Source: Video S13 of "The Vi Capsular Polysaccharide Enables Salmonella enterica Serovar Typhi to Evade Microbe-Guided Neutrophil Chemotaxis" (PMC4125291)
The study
The authors use single-cell experiments, in which one neutrophil held on a micropipette is presented with bacteria, to ask whether Salmonella Typhi and related bacteria differ in the chemotactic response they induce, and what role the Vi capsule and complement play.

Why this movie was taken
It tests the receptor for complement fragment C5a. The neutrophil comes from a C5aR-deficient mouse (BALB/c background). The target is a small clump of the S. Typhi ΔtviB-vexE mutant, which makes no Vi capsule, agglutinated with antiserum and held on a second micropipette. Medium contains murine serum; the caption does not name the serum's mouse strain. Single-panel, greyscale transmitted-light view, no fluorescent marker. Printed at top left: date, clock time, a running counter (matches seconds) and a pressure in cm H2O. The clock runs from 17:29:30 to 17:52:31, about 23 min over 398 frames; even frame spacing is not stated. No scale bar.

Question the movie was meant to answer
How, if at all, does a neutrophil lacking C5aR respond when non-capsulated S. Typhi is brought close to it?

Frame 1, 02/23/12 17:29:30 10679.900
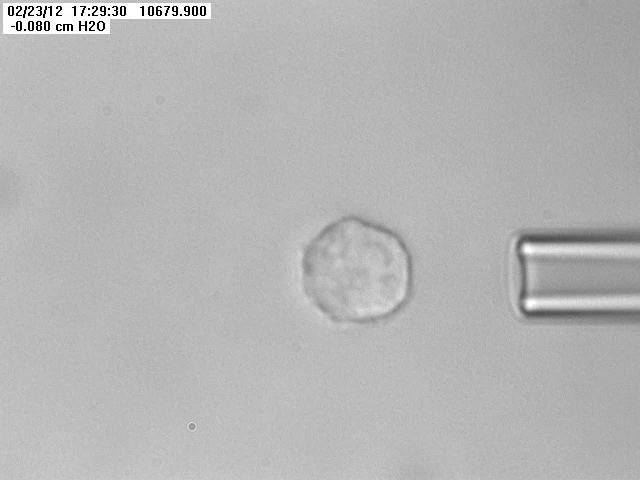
A mouse neutrophil lacking C5aR sits alone near the empty mouth of a micropipette, with no bacteria yet in view, so this is its baseline before the test. Normally, serum complement activated on a bacterial surface cleaves C5, and the small fragment C5a diffuses away. A neutrophil senses that gradient through C5aR, a Gi-coupled receptor whose signalling drives actin assembly on the side facing the source, pushing out a pseudopod before any contact. In other work, the Vi capsule limits complement deposition. The ΔtviB-vexE bacteria lack that shield, and antibody from the agglutinating antiserum could add classical-pathway activation, so the clump should be a good C5a source if the serum's complement is active. This cell should be blind to that C5a, but it probably keeps formyl-peptide and leukotriene receptors, plus Fc and C3 receptors for contact-dependent phagocytosis. The experiment therefore separates sensing at a distance from recognition by touch.

For now the neutrophil looks unpolarised: it is nearly round, with a granular interior, a slightly faceted, finely uneven edge, and no leading pseudopod or tail. The shallow unevenness is probably ordinary membrane folding or slight cortical activity, though one frame cannot show whether the edge is moving.

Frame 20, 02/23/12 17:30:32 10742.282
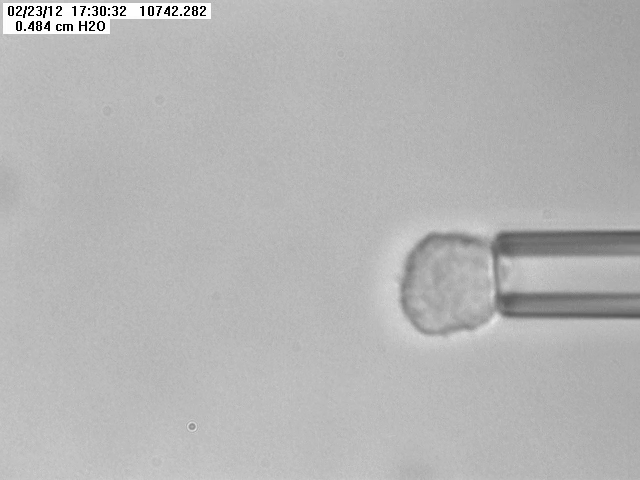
The neutrophil has been captured but stays unpolarised, and no bacteria are in view yet. Its travel is passive: it first drifts away from the pipette, then is seated at the mouth by 17:30:23 after the pressure reading turns positive. This jump is far too fast for crawling, and the cell puts out no pseudopod, so suction probably carried it. The operator also changed the relative heights or focus of cell and pipette just before capture, so repositioning of the chamber may have contributed.

The final reading, about 0.48 cm H2O, is only some 47 Pa. The cell flattens against the glass with at most a shallow cap inside, so its cortical tension, from actomyosin under the membrane, probably balances this pull. That flat face is mechanical, not a sign of a front or a tail.

The fine unevenness of the edge changes between frames, and the free side looks finely ruffled, probably from low-level cortical activity, although rotation and focus changes contribute. Since none of this grows into a directed protrusion, the held cell is a usable baseline for the bacterial test.

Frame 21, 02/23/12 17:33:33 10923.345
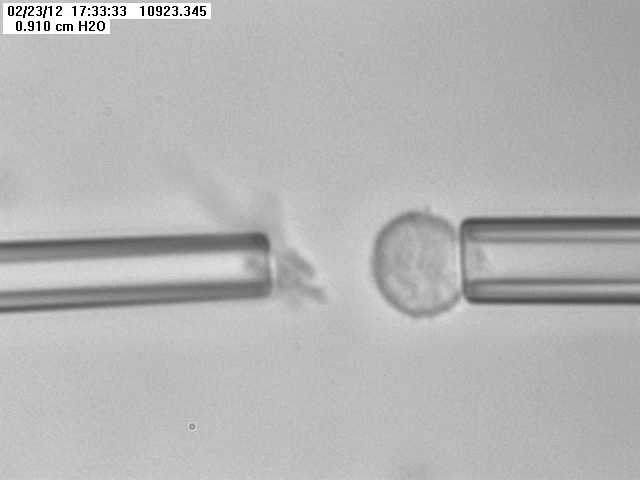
The test has begun: the bacterial clump now faces the neutrophil across a gap of about half a cell diameter, and the cell shows no directed response. A second pipette holds the clump, whose rod-like pieces project toward the cell, with more of it blurred out of focus. Over this distance a small peptide such as C5a should diffuse in about a second or less, so any gradient has probably reached the cell, although these frames do not show how long the clump has been in place.

The neutrophil has become rounder and smoother than at capture, with no pseudopod on the side facing the bacteria. Its only projection is a tiny bump on its flank near its own pipette, not aimed at the clump. The rounding suggests an evenly tensioned, quiescent cortex, which still resists deep aspiration as pressure rises to 0.91 cm H2O (about 89 Pa). This fits blindness to C5a, but a delayed response, or the lack of an active C5a source, remains possible.

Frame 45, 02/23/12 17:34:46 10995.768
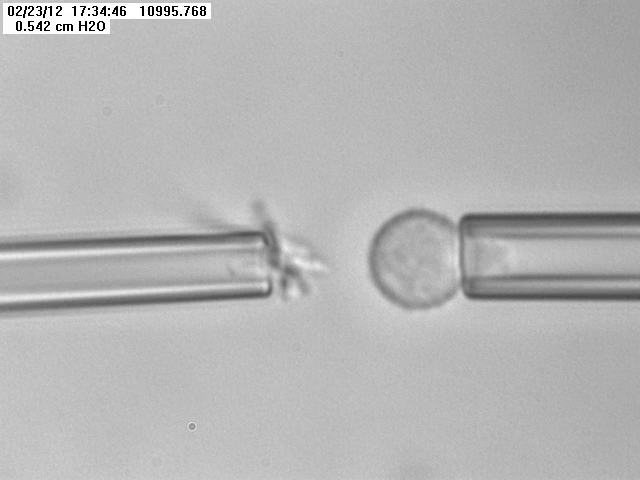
The neutrophil still makes no chemotactic response after at least 73 s facing the bacteria across a nearly unchanged gap. Its facing side stays smooth and convex, and the small flank bump fades without becoming a pseudopod. Human neutrophils near a complement-activating target typically take about a minute to begin a pseudopod, but the lag ranges from seconds to several minutes (PMC5445147). This silence therefore fits missing C5a sensing without yet being decisive, and nothing here shows that C5a is being made.

The clump is now in focus as several rods splayed from the pipette mouth, so bacterial surface is plainly exposed to the serum.

The cell's one progressive change is away from the bacteria: a tapered tongue lengthens inside its own pipette while the outer body shrinks slightly. This is probably slow viscous flow under suction, so the earlier impression of a cortex balancing the pull was too strong. The tongue persists after pressure drops to 0.54 cm H2O, which leaves weak active protrusion possible, but suction is the simpler cause.

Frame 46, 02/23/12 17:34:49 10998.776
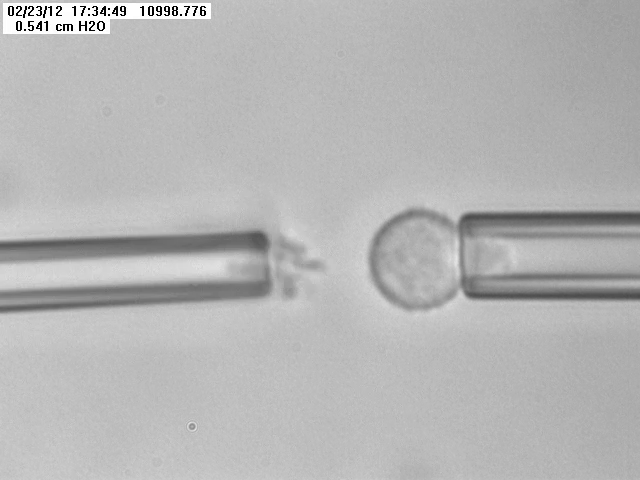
The neutrophil does not respond in these 3 s: its outline stays round, with no pseudopod toward the bacteria, and the gap is essentially unchanged. That adds little to the earlier silence, because even a sensing cell may take longer than this to build a visible protrusion.

The bacteria look different only because their pipette shifted in height relative to the focal plane, while the neutrophil stayed equally sharp. Short rods still project from the mouth toward the cell, and those splayed over the upper rim are now out of view. This is probably the operator re-levelling the clump, not bacteria swimming or dispersing, so the target and any complement activation on it should be much as before.

The tongue inside the holding pipette keeps nearly the same length at a steady 0.54 cm H2O, with a slightly blunter tip. At this lower suction the cell is close to mechanical balance over these seconds, although slow creep could go unnoticed.

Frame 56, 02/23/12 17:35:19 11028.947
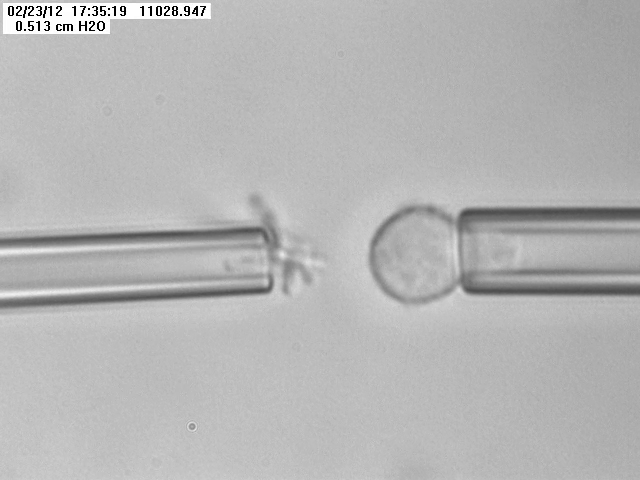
The neutrophil still makes no chemotactic response, now after at least 106 s facing the bacteria: its near side stays smooth and convex, with no pseudopod, and the gap is essentially unchanged. This strengthens the case that the cell does not sense whatever C5a the clump produces, and any remaining formyl-peptide or leukotriene signalling is evidently too weak here to polarise it.

The rods, including the one over the upper rim, come back into view in much the same splayed arrangement as the target pipette returns to focus, which supports re-levelling rather than dispersal.

The tongue in the holding pipette lengthens slightly, by roughly a tenth of a cell diameter, while the outer body becomes a little smaller. The near-balance I inferred earlier therefore does not hold over 30 s. Slow viscous creep under the steady pull of about 0.51 cm H2O (50 Pa) is still the likeliest cause, although a weak active contribution, directed away from the bacteria, cannot be excluded.

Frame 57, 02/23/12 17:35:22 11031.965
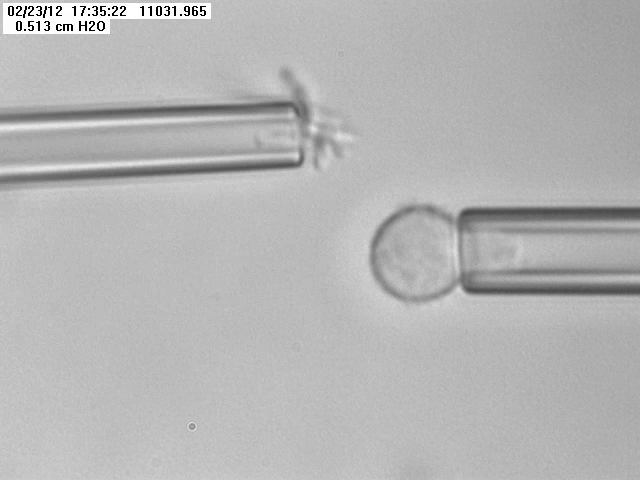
The neutrophil has its bacterial stimulus moved to a new direction but does not respond within these 3 s. The target pipette shifts sideways and slightly forward, carrying the clump from directly in front of the cell to an oblique position about 60° off the original axis. The gap widens from about half to nearly one cell diameter. The rods keep their splayed arrangement, so the clump travels as a unit, probably held by antibody cross-links and pipette suction rather than by bacterial swimming.

Any C5a gradient should re-form around the new position within seconds, though weaker at the cell. In other work, chemotaxing neutrophils redirect their protrusion when the source moves, so the shift may be a deliberate test of directionality, or simply repositioning. Here the cell stays round and smooth, with no pseudopod on either its old or new facing side, but 3 s is too short to count as a failure to reorient. The tongue in the holding pipette is essentially unchanged at 0.513 cm H2O.

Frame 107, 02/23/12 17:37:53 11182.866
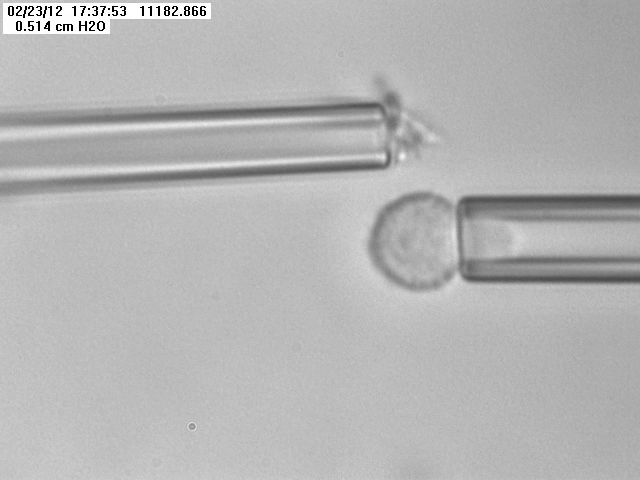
The neutrophil still makes no chemotactic response, although the bacteria have been brought much closer. By 17:35:25 the clump sits beside its flank, a little over a third of a cell diameter away, and stays there for almost two and a half minutes. A C5a gradient should be steep here, yet the cell sends out no pseudopod. The slight shoulder and fine roughness that come and go along its edge are probably low-level cortical activity. This is a fairer test than the 3 s after the earlier move, and it strengthens the case for missing C5a sensing, though C5a production is still not shown directly.

Inside the holding pipette, the tongue fills out from a taper to a blunt plug. It lengthens by about a tenth of a cell diameter until about 17:36:52, then shortens by roughly a quarter by 17:37:23 and only partly recovers by 17:37:53. With suction steady near 0.513 cm H2O, simple viscous creep no longer explains it; rising cortical tension, perhaps from actomyosin, or weak activity unrelated to the bacteria, probably contributes.

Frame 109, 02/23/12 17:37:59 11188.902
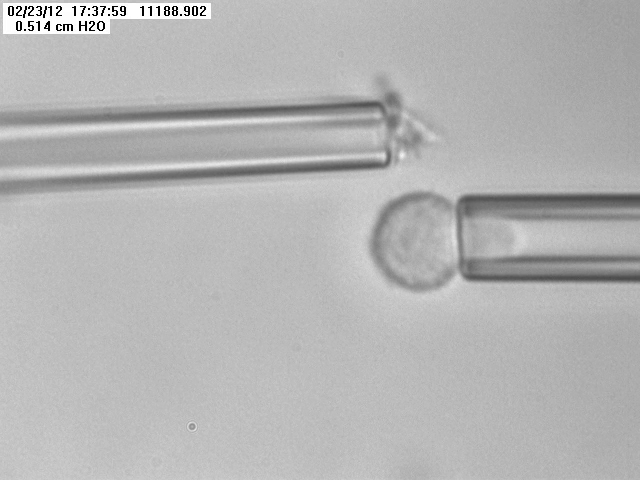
The neutrophil does not visibly change over these 6 s. The side nearest the bacteria stays convex, with no pseudopod, and the clump remains a little over a third of a cell diameter away with its rods in the same splayed arrangement. Six seconds adds little alone, but it extends the silence at this close position to at least 154 s, longer than the minute or so that human neutrophils typically need, although some take several minutes (PMC5445147). The lack of response therefore still fits missing C5a detection, although a cell that is generally unresponsive, or a weak C5a source, would look the same.

The blunt tongue in the holding pipette keeps essentially the same length at a steady 0.51 cm H2O. Cortical tension and suction are probably close to balance for now, and the earlier shortening is not continuing as a sustained retraction.

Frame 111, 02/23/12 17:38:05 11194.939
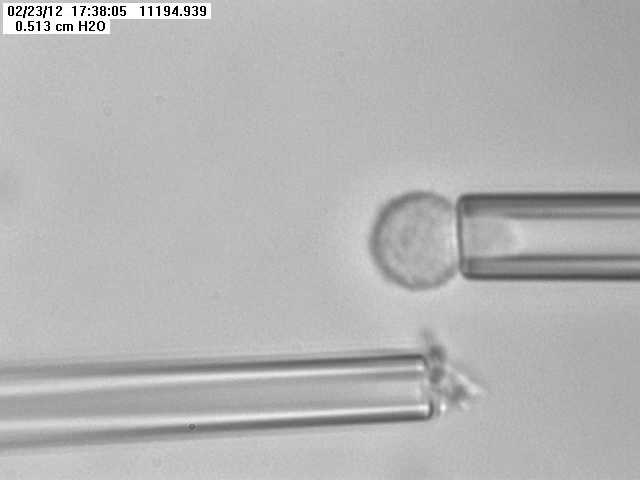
The neutrophil now faces its bacterial stimulus from the opposite flank and does not visibly respond within these 6 s. The clump is carried around the free front of the cell, passing obliquely ahead at nearly one cell diameter by 17:38:02, and reaches the far flank by 17:38:05. Its nearest rod is then a little under half a cell diameter from the membrane. The rods keep their splayed arrangement, so the C5a source, if active, is probably unchanged and its gradient should reverse across the cell within seconds, once the stirring from the move settles.

This second large shift makes a deliberate test of directionality likelier than simple repositioning. The cell stays round, with no pseudopod on either flank, but it had no polarity to reverse, and a few seconds is too short to call this a failed response.

The tongue in the holding pipette also keeps its length at 0.513 cm H2O, so moving the bacteria has no visible effect on it.

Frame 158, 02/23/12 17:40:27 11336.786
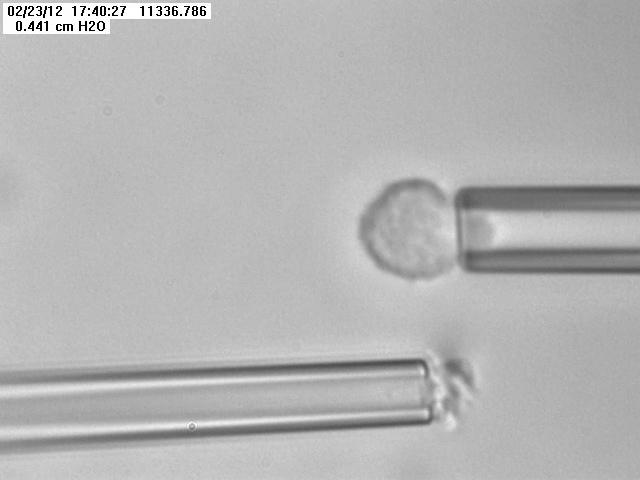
The neutrophil still makes no chemotactic response after 142 s with the bacteria on this flank, where its facing side stays convex without a pseudopod. A small point forms at its free front and is clearest at the end, but it is not aimed at the clump, so it is probably undirected cortical activity. The clump's rods rearrange or rotate out of focus and leave a wider gap, at least half a cell diameter, so any C5a gradient at the cell should now be weaker.

The clear change is inside the holding pipette: the tongue shortens to about 60% of its length as the outer body swells slightly. A first small step occurs by 17:38:14, before suction falls to 0.44 cm H2O (43 Pa) at 17:38:26, and the tongue then holds its length for over a minute at the weaker pull. It shortens again from about 17:39:54 at unchanged pressure, so the lower suction alone does not explain the withdrawal; rising cortical tension, perhaps from actomyosin, is likelier. The cell is therefore not mechanically inert, which argues somewhat against general unresponsiveness, but it shows no orientation to the bacteria.

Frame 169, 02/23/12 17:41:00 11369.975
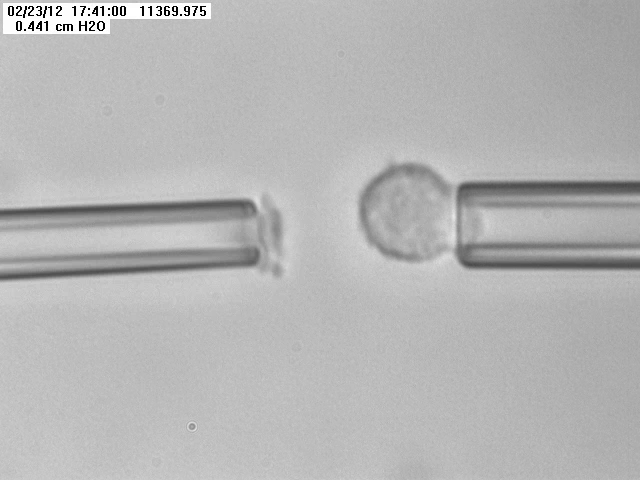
The neutrophil is offered the bacteria head-on again and relaxes toward a sphere instead of reaching for them. The clump is carried from the flank to the free front by 17:40:36, a little over half a cell diameter away. The blunt point at that front formed before the clump arrived, so it is not a response to it. The point now faces the bacteria, yet it subsides by 17:41:00. A gradient the cell could sense would probably have reinforced it, so its loss over some 20 s modestly supports missing C5a detection.

The tongue in the holding pipette shortens further at a steady 0.44 cm H2O, so cortical tension probably still exceeds the pull. As it shortens, the body slips sideways off the pipette axis by about a tenth of its diameter, most likely a passive loss of seating.

The target changes too: rods appear inside its pipette, move deeper, and the clump flattens across the mouth, probably under suction. Less bacterial surface is exposed and the gap widens to about 0.8 cell diameter, so any C5a signal may be weaker, making the later silence less telling.

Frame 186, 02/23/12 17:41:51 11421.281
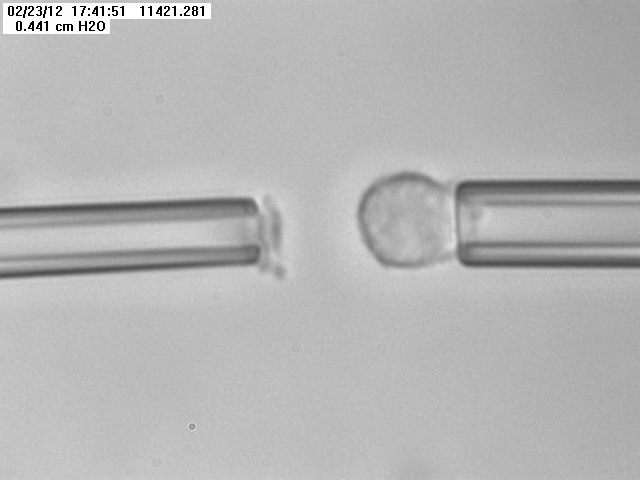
The neutrophil still makes no chemotactic response, now after at least 72 s with the bacteria head-on. Its free front stays broadly convex and grows no pseudopod, and the gap remains about 0.8 cell diameter. The flattened clump is essentially unchanged, so the limits on this presentation still apply: a distant, less exposed source makes the silence less telling than at the earlier close position.

The cell's small surface activity is not aimed at the clump. A tiny point on its flank persists until about 17:41:18, then fades while the edge changes between rounded and slightly faceted. This is probably undirected cortical activity, with some contribution from rotation or focus.

The outer body settles by nearly a tenth of its diameter back toward the axis of the holding pipette, most likely passive reseating. The short tongue inside shows little further withdrawal at a steady 0.44 cm H2O, so cortical tension and suction are probably near balance again, and the earlier excess of tension has not continued.

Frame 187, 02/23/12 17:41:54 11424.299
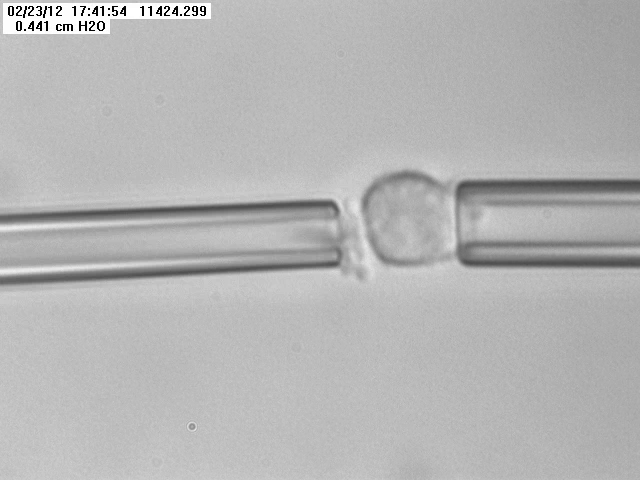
The experiment now shifts from sensing at a distance to recognition by touch: within 3 s the operator carries the clump across the gap until its rods lie against, or almost against, the neutrophil's free front. A bright fringe along the edge keeps me from confirming contact. The front becomes flatter and sits back by roughly 5% of the cell's diameter. Because this coincides with the pipette's advance, it is probably a passive dent from the bacteria or the fluid pushed ahead of them, rather than an active retraction.

If the surfaces touch, Fcγ receptors could bind antiserum IgG on the rods and complement receptor 3 could bind iC3b, neither of which needs C5aR. In other work, such binding drives local actin assembly into a phagocytic cup, so engulfment here would show that the cell is competent and weaken the "generally unresponsive" explanation. No cup or pseudopod is visible yet, but 3 s is too short to judge. The tongue in the holding pipette is unchanged at 0.441 cm H2O.

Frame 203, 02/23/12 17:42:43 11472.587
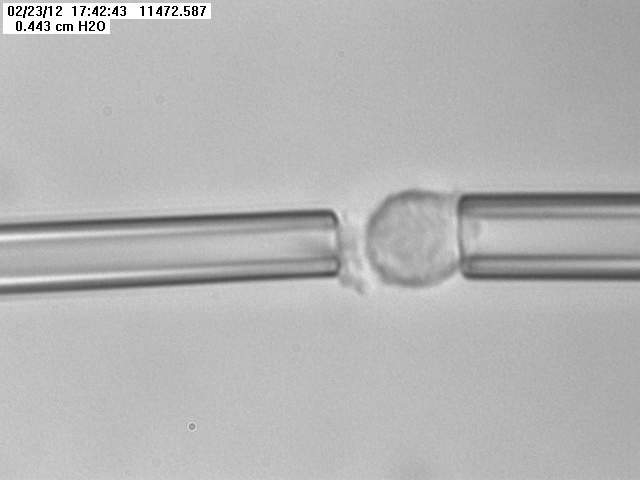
The neutrophil rounds up beside the bacteria instead of reaching for or engulfing them. For 49 s the rods stay within roughly a tenth of a cell diameter of its free front, yet no pseudopod or phagocytic cup forms. The flattened front becomes convex again by about 17:42:19 with the clump still close, which fits passive recovery from a dent, driven by cortical tension.

A narrow bright gap still separates most rods from the membrane, so firm contact now looks less likely than I suggested. Without it, Fcγ receptors and complement receptor 3 cannot bind, and the missing cup says little about phagocytic competence. As a test of sensing at a distance, however, this is the closest presentation so far, and the silence further supports missing C5a detection.

The body moves into line with its pipette, probably reseating passively as the operator repositions the holder. The short tongue inside shortens slightly at most, at a steady 0.44 cm H2O, so tension and suction remain near balance.

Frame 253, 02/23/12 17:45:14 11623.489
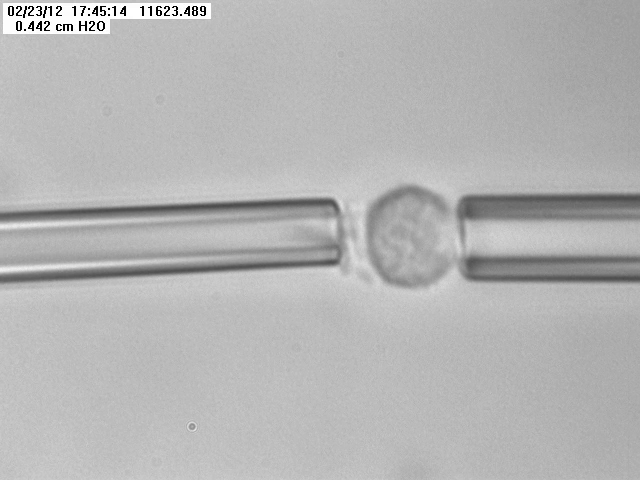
The neutrophil appears to draw its short tongue out of the holding pipette and round up, still without reaching for the bacteria, now about 200 s after they were brought close. The tongue changes little until about 17:44:22 and is nearly gone from view by 17:44:49. By 17:45:14 the cell seems to meet the mouth only at a narrow, tapered contact, and its body has grown by about 3%. Suction stays at 0.44 cm H2O. Rising cortical tension, probably from actomyosin, could explain a withdrawal, but a leaking seal or a small shift of the holder could also weaken the effective pull. The holder drifts out of focus at the same time, so a shallow cap may remain unseen.

Small points appear on the flank beside the holding pipette around 17:43:07 to 17:43:34, then subside. Lying away from the clump, they look like undirected cortical activity.

The front facing the rods stays convex, with no pseudopod or cup and a narrow bright gap still separating most of them. The cell remains unoriented, which further supports missing C5a sensing, while phagocytic competence remains untested.

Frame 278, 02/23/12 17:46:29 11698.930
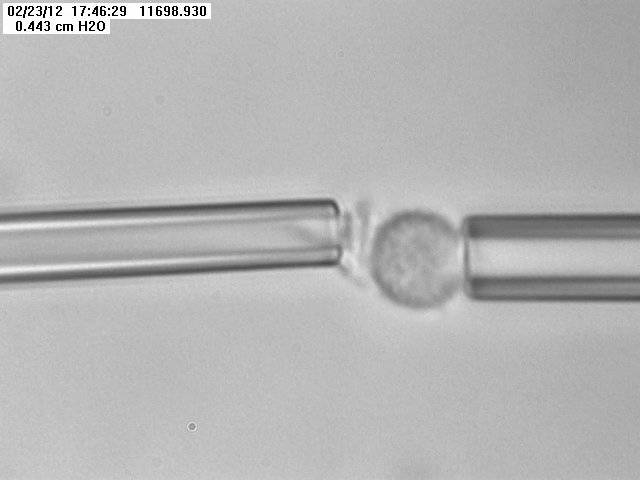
The neutrophil remains unpolarised beside the bacteria, now about 275 s after they were brought close. It stays nearly spherical, with no pseudopod or phagocytic cup, even as the holding pipette shifts sideways by about a fifth of a cell diameter, mostly after 17:46:05. Cell and pipette move together, so this is transport rather than crawling. It also shows the narrow contact still holds the cell, making a complete loss of suction unlikely, though a partial leak remains possible.

No tongue is visible inside the mouth at a steady 0.44 cm H2O, and the body keeps its size. Cortical tension probably keeps the cell rounded, although the holder is still out of focus and could conceal a shallow cap.

By the end, one rod stands away from the clump near the cell's shoulder. It may have been turned or drawn out as the cell slid past, possibly through a weak attachment, but focus or flow could also explain it. Without clear contact or a cup, phagocytic competence stays untested.

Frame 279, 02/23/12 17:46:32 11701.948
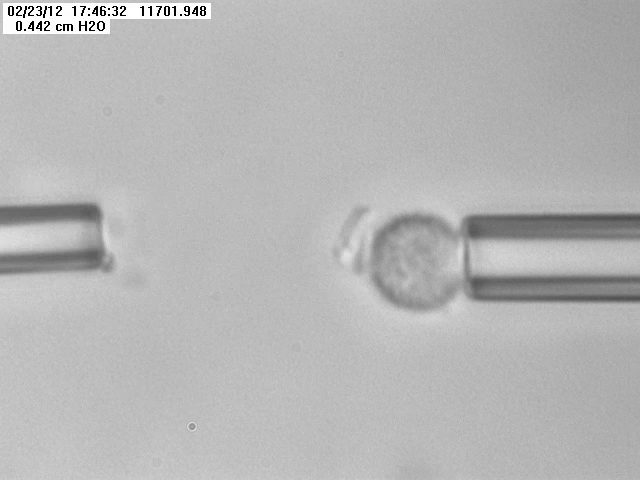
The bacteria have been handed over to the neutrophil: within 3 s the target pipette withdraws by more than two cell diameters, and most of the visible clump stays beside the cell's free front. Only a small fragment remains on the pipette rim. The rods do not follow the glass, so the neutrophil probably holds them, with Fcγ receptors binding antiserum IgG or complement receptor 3 binding iC3b; neither needs C5aR. My earlier view that firm contact was unlikely therefore looks too strong, because the lower rods lie at the membrane even though the upper ones stand away. The operator may instead have released or expelled the clump, leaving it merely floating there, and only its persistence against drift would settle this.

The neutrophil stays round, with no pseudopod or phagocytic cup, at a steady 0.44 cm H2O. If the rods are bound, the contact-dependent test of phagocytic competence can now begin, but 3 s is too short to judge it.

